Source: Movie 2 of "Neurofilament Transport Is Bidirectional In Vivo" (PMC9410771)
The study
The authors photoactivate a fluorescent neurofilament protein in short segments of myelinated axons, in peripheral nerves dissected from hThy1-paGFP-NFM transgenic mice. They follow the fluorescence over time to study how neurofilaments are transported, comparing sexes, ages, nerve positions and metabolic inhibition.

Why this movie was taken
It is the example from an 8-week-old female, for comparison with males. A desheathed, excised tibial nerve is kept in flowing oxygenated saline at 37°C, without inhibitors. Neurons express neurofilament protein M tagged with photoactivatable GFP at a low level; grey signal is activated paGFP-NFM, and single filaments cannot be resolved. The bright stripes are axon segments, kept apart by their myelin sheaths (not labelled). Violet light activated a 40 µm long segment of each axon. Single panel, spinning-disk confocal, 100× objective; proximal (cell body side) left, distal right. Clock is min:s, 00:00 to 30:00, about 30 s per frame; zero is 1 min after activation. Repeated imaging also bleaches paGFP. No scale bar.

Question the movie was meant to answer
What happens over time to the activated fluorescence within the segments, at their two ends and in the flanking axon?

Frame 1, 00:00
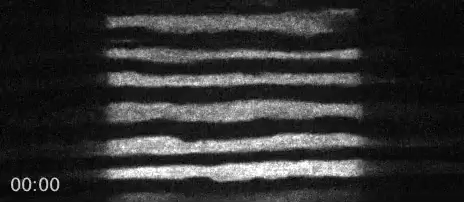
Each stripe is a myelinated motor or sensory axon of the tibial nerve, packed with neurofilaments: long, space-filling polymers, here carrying some paGFP-NFM, that help set axon calibre. They are made in the cell body and, in other work, are moved along microtubules by kinesin and dynein in brief fast runs, in both directions, separated by long pauses, giving slow net anterograde transport. Because these motors consume ATP, the oxygenated saline at 37°C matters. Activation marks only the filaments lying in a 40 µm window, so later loss from it, and gain in the axon on either side, will report filaments leaving, with bleaching also dimming the signal.

One minute after activation, the marked filaments still fill their original segments. About six axons show near-continuous signal across their width, ending abruptly at both the proximal and distal borders, so most of the tagged protein is not freely diffusing. The axons vary in calibre and brightness, probably through differing neurofilament content, paGFP-NFM expression and depth; the uppermost seems to slip partly out of focus distally. Faint signal already flanks the axons on both sides, at roughly 5–15% of segment brightness. Part of it is probably the weak fluorescence that these axons have before activation, from autofluorescence and unconverted paGFP (PMC10035772). Early-departing filaments, a small soluble pool or stray activating light could add to it, and one frame cannot separate these.

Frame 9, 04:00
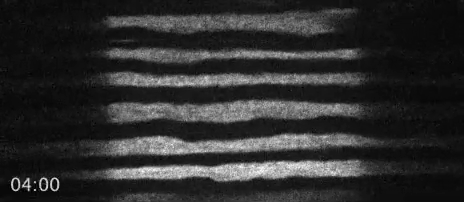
Marked neurofilaments are now leaving the activated segments through both ends. Over four minutes the flanking axon brightens on the proximal and distal sides, most clearly in the two brightest axons, while the abrupt borders soften into short gradients. This growth weakens stray activating light as the main source of the gain, since wrongly activated protein would only bleach. A freely diffusing pool should have blurred the borders over many micrometres within the first minute or so, so gradual accumulation better fits filaments moving intermittently, probably carried by kinesin distally and dynein proximally. The link to motors is an inference: in the study's inhibitor-treated male example, the flanks of several axons also gain a few percent of segment brightness over the same four minutes. No net directional bias is evident.

The segments dim along their whole length, by about 10–17% in their centres, but keep their position and contours, so most marked filaments are probably paused or have moved only a short way. In the centre, departing filaments can be replaced by marked neighbours, and the inhibited axons fade by about 10% there, so much of the early central fading is probably bleaching. At the borders, unmarked filaments can replace those that leave. The uppermost axon gains only a weak proximal tail, partly because it is dimmer and partly out of focus.

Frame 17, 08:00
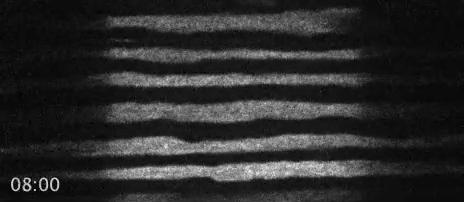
Marked neurofilaments keep leaving through both ends, and some have now travelled well into the flanking axon. In the second-brightest axon, faint signal reaches the proximal edge of the field, roughly 15 µm from the border, with a similar distal tail. The broad axon above it and some thinner ones also show weak flank signal, so exchange is not confined to the brightest fibres. Motor-driven runs, measured elsewhere at around half a micrometre per second, could cover this distance in under a minute. The slow build-up therefore probably reflects how rarely paused filaments start running.

The borders blur further but stay in place, so the population spreads both ways rather than advancing as a block; a net distal drift of a few micrometres could still be hidden. The segments keep dimming gradually along their length, including centrally, where bleaching probably still contributes much of the loss. The uppermost axon still shows almost no flank signal, which its dimness could explain.

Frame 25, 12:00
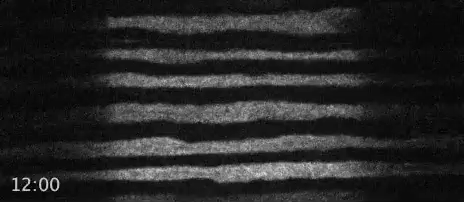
Neurofilaments probably continue to leave at both ends, with no sudden phase. In the two brightest axons, the flanking signal holds or strengthens slightly while the activated segments dim. Imaging bleaches marked filaments in both places, so the flanks are probably still receiving new arrivals. Distal tails in these axons now reach the edge of the field, so some marked filaments may be passing out of view. The thinner axons and the broad one keep weak tails on both sides.

The flank signal is strongest beside each border and fades outward. That profile fits filaments that run, pause and sometimes reverse, so that most have gone only a short way. The borders remain recognisable in place, and most segments keep their contours as they fade, suggesting that many marked filaments remain within and that exchange is not grossly changing axon calibre. The exception is the uppermost axon, whose dark distal notch has partly filled in; a small shift of the axon relative to the focal plane could do this, so it is weak evidence for spread. Any net distal bias is still too small to see.

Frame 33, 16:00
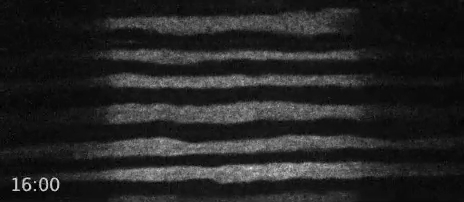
Neurofilament exchange probably continues in both directions without an obvious change of pace. In the two brightest axons, the segments dim a little more while the flanks roughly hold their brightness. The contrast across each border therefore shrinks, and the ends are now broad gradients. Because bleaching also affects the flanks, their steadiness suggests continued arrivals, although some marked filaments are probably also leaving the field or returning to the segment. Tail growth does not by itself show that the axons are making enough ATP to run kinesin and dynein: in the study's inhibitor-treated male example the flanks gain a similar fraction of segment brightness by this time, perhaps because inhibition was incomplete.

The narrowings and bulges along these axons stay in place while the marked population disperses. They are therefore probably local features of axon calibre, perhaps at Schmidt-Lanterman clefts, rather than clumps of filaments being carried along. The thinner axons and the broad one keep weak tails on both sides. The uppermost axon keeps a faint proximal tail, a few percent of its own starting brightness. Neither direction clearly dominates.

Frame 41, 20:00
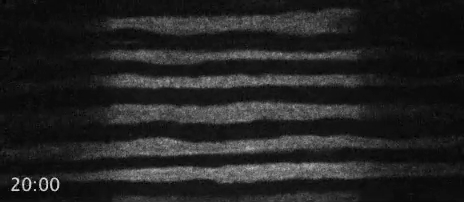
Neurofilaments probably keep dispersing slowly through both ends, with no change of direction visible. All segments fade a little further, including centrally, while the flanks of the second-brightest axon hold and the brightest axon's hold or gain slightly, its distal tail strengthening at the edge of the field. Bleaching is dimming these tails as well, so some marked filaments are probably still arriving, partly offset by others returning or moving out of view.

The axons increasingly differ from one another. The centres of the two brightest have lost about half their starting signal, the other four about 35–40%. Bleaching alone should take a similar fraction from every axon, so filaments in the two brightest are probably leaving more often or pausing less. Their signal also grades smoothly from segment into flank, whereas the broad axon above them still drops clearly at both borders. The uppermost looks almost confined to its segment, but its proximal tail is only a little weaker for its brightness, so dimness explains much of that. Within the segments no bright packet travels along an axon, consistent with many filaments moving independently rather than as a group.

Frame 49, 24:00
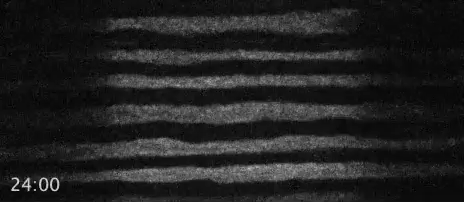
Neurofilaments probably continue to exchange across both ends, but little visibly changed over these four minutes. The segments dim slightly further along their whole length. The flanks of the two brightest axons roughly hold, still grading smoothly into the segments, while the broad axon keeps weak tails on both sides. As marked filaments thin out near the borders, fewer remain to leave and more of those outside can return. Net loss can therefore slow even if each filament moves as before, so the flat flanks are not evidence of failing motors or ATP supply.

In adult mouse tibial nerve, net neurofilament transport has been estimated at about 0.06 mm per day, and in distal sciatic nerve at 0.12 mm per day (PMC10035772). Such rates would shift the population only about 1–2 µm in the 25 minutes since activation, small enough to hide within these broad gradients. No distal shift appears here: in the four upper axons the centre of the signal has moved by less than about 0.5 µm, and in the second-brightest it lies nearly 1 µm proximally, although the limited field weakens this test. The axon contours remain essentially unchanged, consistent with departing marked filaments being replaced by unmarked ones.

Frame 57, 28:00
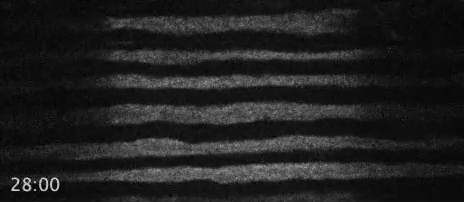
The axons may still be exchanging neurofilaments through both ends, but the visible change over these four minutes is small. The segments dim slightly along their whole length, by little more than the study's inhibitor-treated axons do over the same interval, so bleaching can explain most of it. The flanks of the two brightest axons roughly hold on both sides, although the second-brightest axon's distal tail weakens slightly. Steady flanks under bleaching hint at continued arrivals, but four minutes of bleaching removes too little from a faint tail to prove them, and the hint says nothing about ATP supply. The broad axon's weak tails also persist, so it may be exchanging filaments more slowly rather than not at all.

About 29 minutes after activation, every segment remains brighter than its flanks. Many marked filaments have therefore stayed within or returned, as expected if long pauses dominate their movement. In other work, some filaments pause for an hour or more (PMC10035772). The uppermost axon keeps only a faint proximal tail, and no net distal shift is apparent.

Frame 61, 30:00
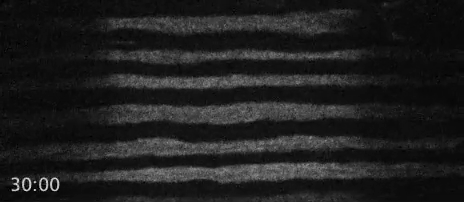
The marked neurofilaments did not visibly redistribute over these last two minutes. The segments dim very slightly, within about the frame-to-frame variation, and the two brightest axons keep their graded tails on both sides. This is too short an interval to show transport still running.

Over the whole half hour, filaments left through both ends, most clearly in the first 12 minutes, while many marked ones remained within the original 40 µm or returned. The centres of the two brightest axons kept about 40% of their starting signal and the others about half. Axons in the study's inhibitor-treated male example also kept slightly more than half, so in the four dimmer axons bleaching could account for most of the central fading, whereas the two brightest probably lost more filaments as well. This fits bidirectional, motor-driven runs broken by long pauses, although the movie neither identifies the motors nor shows that the spread needs ATP. The uppermost axon shows only a faint proximal tail. No distal drift is apparent; in the second-brightest axon the centre of the signal ends about 1 µm toward the cell body. Any difference from males will need bleach-corrected flank intensities across many axons.

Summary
Neurofilaments fill myelinated axons and help set their calibre. In other work, motors carry them along microtubules in both directions, in brief ATP-dependent runs separated by long pauses. Here, marked filaments at 00:00 filled sharply bounded 40 µm segments, so most tagged protein was not diffusing freely. By 04:00 the flanks brightened on both sides, and by 08:00 faint tails in the second-brightest axon extended to or near the field edges. Flank growth was clearest up to 12:00. From 16:00 to 30:00 the segments kept fading while the tails of the two brightest axons mostly held, so further redistribution was gradual and hard to see. Net loss is expected to slow as marked filaments thin near the borders and some return, so this does not show transport stopping. Every segment still outshone its flanks at 30:00, consistent with long pauses. Axon contours held, apart from a probable focus change at the uppermost axon's distal end, probably because unmarked filaments replaced those leaving. Centres kept about 40% of their signal in the two brightest axons and about half in the others. Inhibitor-treated axons in a companion movie also kept slightly more than half, so bleaching probably dominates the fading in the dimmer axons.

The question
Partly answered. Activated fluorescence declined along the whole segment, both ends softened from abrupt edges into gradients, and flanking axon gained signal proximally and distally. Comparing 00:00 with 08:00 shows this best; 16:00 to 30:00 show the broadened ends and continued fading. Bleaching cannot create new flank signal, so some marked filaments must have moved out through both ends, most clearly in the two brightest axons. The movie does not show that this movement needs ATP: flanks gain a similar fraction of segment brightness in the inhibitor-treated male example, perhaps through incomplete inhibition, whereas inhibition blocked neurofilament departure in related work on 5 µm windows (PMC10035772). No net distal shift appears, but the 1–2 µm expected in half an hour at published rates (PMC10035772) would be hard to detect. One female nerve also cannot show a sex difference; that needs bleach-corrected measurements across many axons and animals.

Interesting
1. Neighbouring axons differ: the two brightest fade most in their centres and grow the clearest tails. Equal bleaching would not do this, so their filaments may pause less. Dimness explains much of the uppermost axon's apparent confinement, since it too gains a faint proximal tail. Moderate to low confidence; measure bleaching axon by axon, in optical stacks, and compare with calibre and motor or sensory identity.

2. Faint flank signal is already present at 00:00, one minute after activation, at roughly 5–15% of segment brightness. It is about as strong in the inhibitor-treated example, so early motor-driven departures are probably not its main source. Unactivated axons fluoresce weakly (PMC10035772), and stray light or a small soluble pool could add to this. Compare with a frame taken before activation and others within seconds after it.

3. Local narrowings and bulges persist for 30 minutes while filaments exchange. They are probably structural, perhaps at Schmidt-Lanterman clefts, and filaments may run more often through narrow stretches, as at nodes, where transport is several-fold faster than in internodes (PMC7954336). The stability is fairly certain, the rest a guess; label myelin and microtubules, and activate short windows inside and beside a narrowing.

